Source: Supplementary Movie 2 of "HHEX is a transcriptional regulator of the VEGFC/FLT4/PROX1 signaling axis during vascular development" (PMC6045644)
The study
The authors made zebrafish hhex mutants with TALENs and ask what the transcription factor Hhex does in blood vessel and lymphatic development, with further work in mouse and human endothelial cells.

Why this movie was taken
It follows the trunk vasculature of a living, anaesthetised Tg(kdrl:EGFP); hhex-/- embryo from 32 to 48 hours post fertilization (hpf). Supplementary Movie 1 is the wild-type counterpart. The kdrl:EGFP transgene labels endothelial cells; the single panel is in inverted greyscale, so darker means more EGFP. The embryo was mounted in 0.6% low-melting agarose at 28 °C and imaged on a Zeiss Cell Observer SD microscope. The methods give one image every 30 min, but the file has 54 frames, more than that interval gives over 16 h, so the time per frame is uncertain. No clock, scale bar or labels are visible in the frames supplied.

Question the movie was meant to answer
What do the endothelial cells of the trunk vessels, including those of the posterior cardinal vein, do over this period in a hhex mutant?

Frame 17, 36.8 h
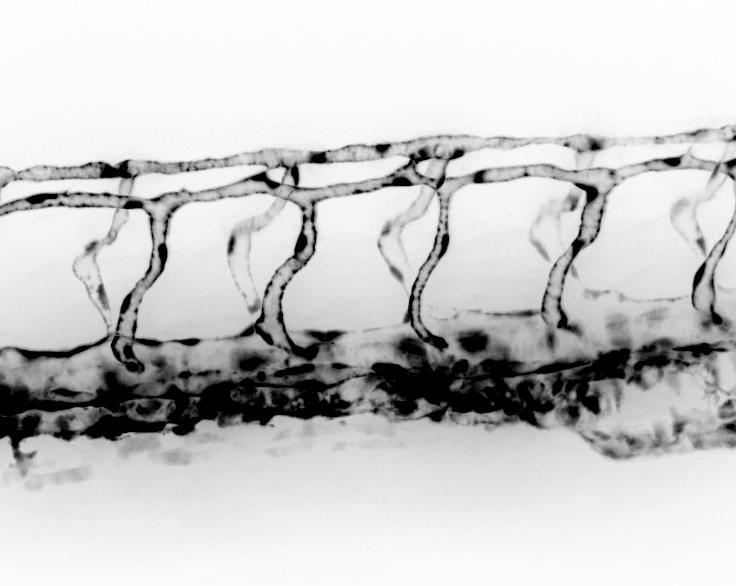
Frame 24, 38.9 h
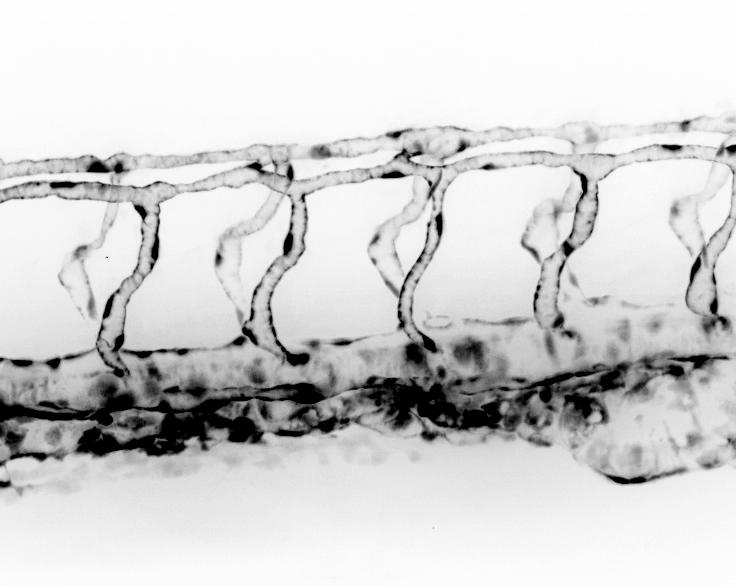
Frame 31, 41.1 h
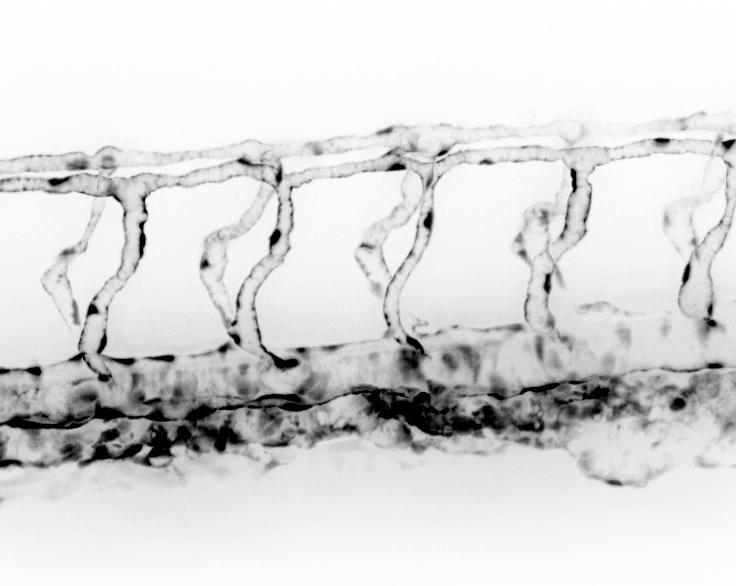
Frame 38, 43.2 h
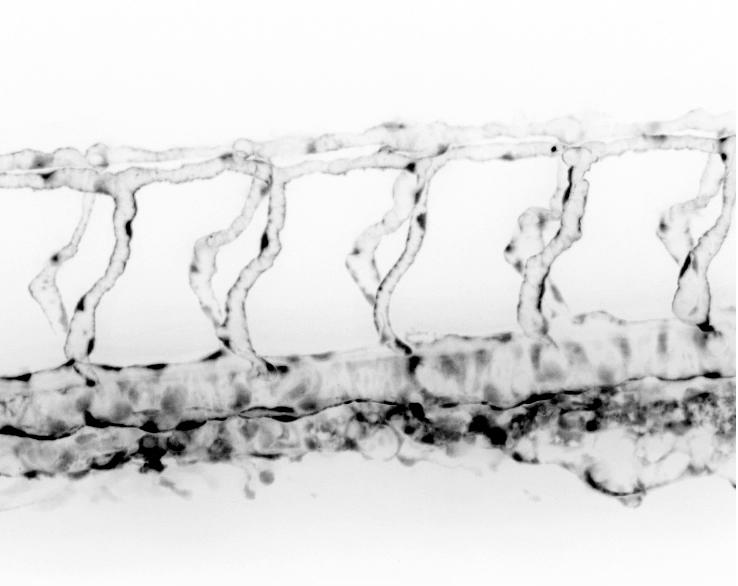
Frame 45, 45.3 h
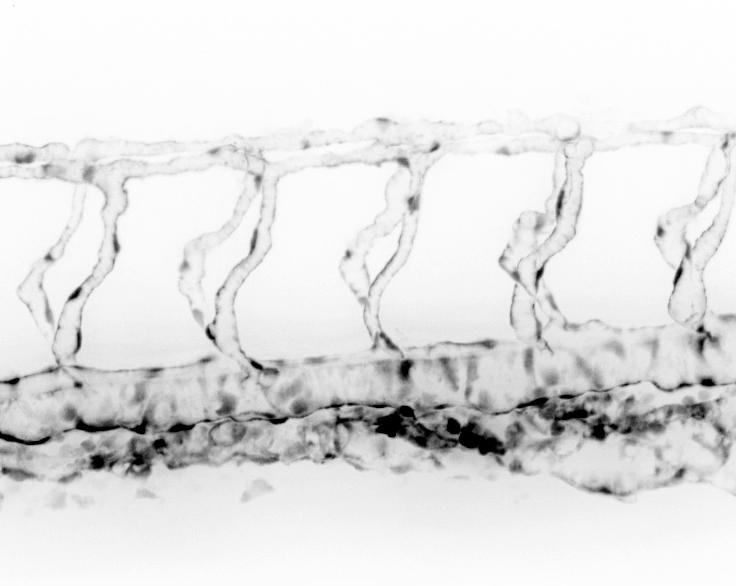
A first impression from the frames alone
Venous cells stay crowded as strongly labelled clumps while no dorsal exit forms. Frames show the vein holding dense kdrl:EGFP-positive clumps and rounded bodies to the end, while the aorta and intersegmental walls thin and fade. My notes found about a third of the sub-aortic strip strongly labelled at 45.3 h, against about a tenth in the wild-type movie. Known biology: secondary sprouts normally leave the vein in this window. Inference: cells specified to leave may accumulate, vein lumen remodelling may be defective, or blood progenitors may collect there. If cells accumulate, the mutant phenotype includes retained cells and not only missing vessels.

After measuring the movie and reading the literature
Bright round cells linger beneath mutant fish aorta
In one hhex-mutant fish embryo the space under the main artery clears of brightly labelled cells later than in one normal embryo, and one spot stays filled with round, very bright cells that look more like young blood cells than vein cells that failed to leave, although no blood marker was tested.

The tests that would decide this, a blood marker, a venous nuclear count and matched siblings, cannot be run on a single-channel movie of one mutant. What follows is a description of one embryo against one wild type.

Between 32 and 48 hours cells normally leave the cardinal vein dorsally. By eye, 0 of 5 nearer intersegmental vessels gains a vein-derived connection in the mutant; at least 2 of 5 do in wild type. This is the paper's own result for this movie.

Crowding is only partly confirmed. At frame 45, 53% of the strip under the third and fourth vessels is strongly labelled, against at most 14% in any wild-type window. Aortas match at that time and whole-frame brightness changes alike, so bleaching or display scaling is not the cause. But the vein clears about five-fold, and by the last frame the excess is clear in 1 of 4 windows. Early frames are saturated and cannot be compared; the right window even began emptier than wild type.

The residual bodies are round and very bright, and by eye change shape and join or part. The overlap measure did not confirm movement: the clump scored 0.50, a static aortic cell 0.63 and the static aortic floor 0.46. Similar bodies appear free inside an intersegmental vessel, the vein and the aorta. Blood progenitors keep kdrl:eGFP at this age, so blood identity in part of the focus is my leading inference, about 50%. Against it, transient free bodies were fewer in the mutant than in wild type (21 against 46), and the paper's haemopoiesis gene sets reflect overexpression against both mutants and siblings, so they do not show extra blood in mutants.

Retained would-be sprout cells are less likely, about 10%: siblings have about one Prox1-positive cell per field and mutants almost none, the focus is local although all exits fail, and grb2b mutants have unchanged vein nuclei. No nuclei were counted here, so this is not excluded.

Individual or axial-level variation (about 25%) remains open: the two fields differ in trunk level and wild type has a milder cluster. Published panels are mixed: Fig. 3c shows a packed mutant vein without a comparable sibling, while Fig. 3f/h and Fig. 1d show no obvious crowding. The new remainder is small: later clearing and a single focus, cause unknown.

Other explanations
1. Embryo-to-embryo or axial-level variation (about 25%). For: n=1 each; the ventral bulge of the vein lies at x about 600-700 in the mutant and 250-500 in wild type; wild type has a milder honeycomb cluster under its aorta. Against: after frame 20 no sampled wild-type window exceeds 0.23, whereas the mutant focus is 0.37-0.77.
2. Slow vein lumen opening, delay or poor flow without blood cells in the focus (about 15%). For: narrower vein strip (53-64 px against 83-88 px; ventral edge tracing is rough); later clearing; pericardial oedema at 5 dpf in text. Against: nearer intersegmental vessels are open by frame 14 in both; the focus persists when neighbouring windows have cleared.
3. Retained venous cells that should have sprouted (about 10%). For: 0 of 5 exits. Against: few cells are specified, about one Prox1-positive cell per field in siblings and nearly none in mutants (Fig. 3e); the excess is in 1 of 4 windows although exits fail at all 5 vessels; crowding is present from the first frames; grb2b mutants have unchanged total vein nuclei. Not excluded: no nuclei were counted here.
4. Bleaching, gain or saturation: not the cause of the late difference because aortas match; it prevents any early comparison.
5. Stalled venous sprout: dark bar under the third vessel, frames 32-33. It separates from the aortic floor later and resembles hoop-shaped aortic cells also seen in wild type.

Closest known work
Nearest: PMC6045644 (source, opened), same mutant and movie, reports missing exits; left as new is only the later clearing and single focus seen in one embryo. PMC8205915 (opened): grb2b mutants with defective secondary sprouting; total vein nuclei unchanged, dorsal bias lost at 32 hpf; no clump in passages read. PMC11986847 (opened): kdrl:eGFP- and cmyb-positive progenitors at 48 hpf in normal fish, so cells of this appearance are expected here; no hhex mutant. PMC6033906 (opened): yap1/taz mutants with deviated or split cardinal vein; different gene, no clump in passages read. PMC6516831 (opened): yap1 mutants with fewer cells leaving the vein, Prox1 unchanged. Searches on hhex and zebrafish blood gave no paper showing this, within an open-access title/abstract search.

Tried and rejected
Bleaching/gain as the late cause (aortas match). Excess along the whole vein (1 of 4 windows late). Partial venous sprout under the third vessel. More free bright cells in the mutant: came out the other way, 21 against 46. Mask overlap as proof of motility: failed, since the static aortic floor scores lower than the clump. Kymograph: persistent dark bands in both movies, not diagnostic. Supp Fig 7 as evidence of a mutant blood excess: dropped, since haemopoiesis is also lower in overexpression than in siblings. Searches on mouse Hhex blood phenotypes found nothing relevant.

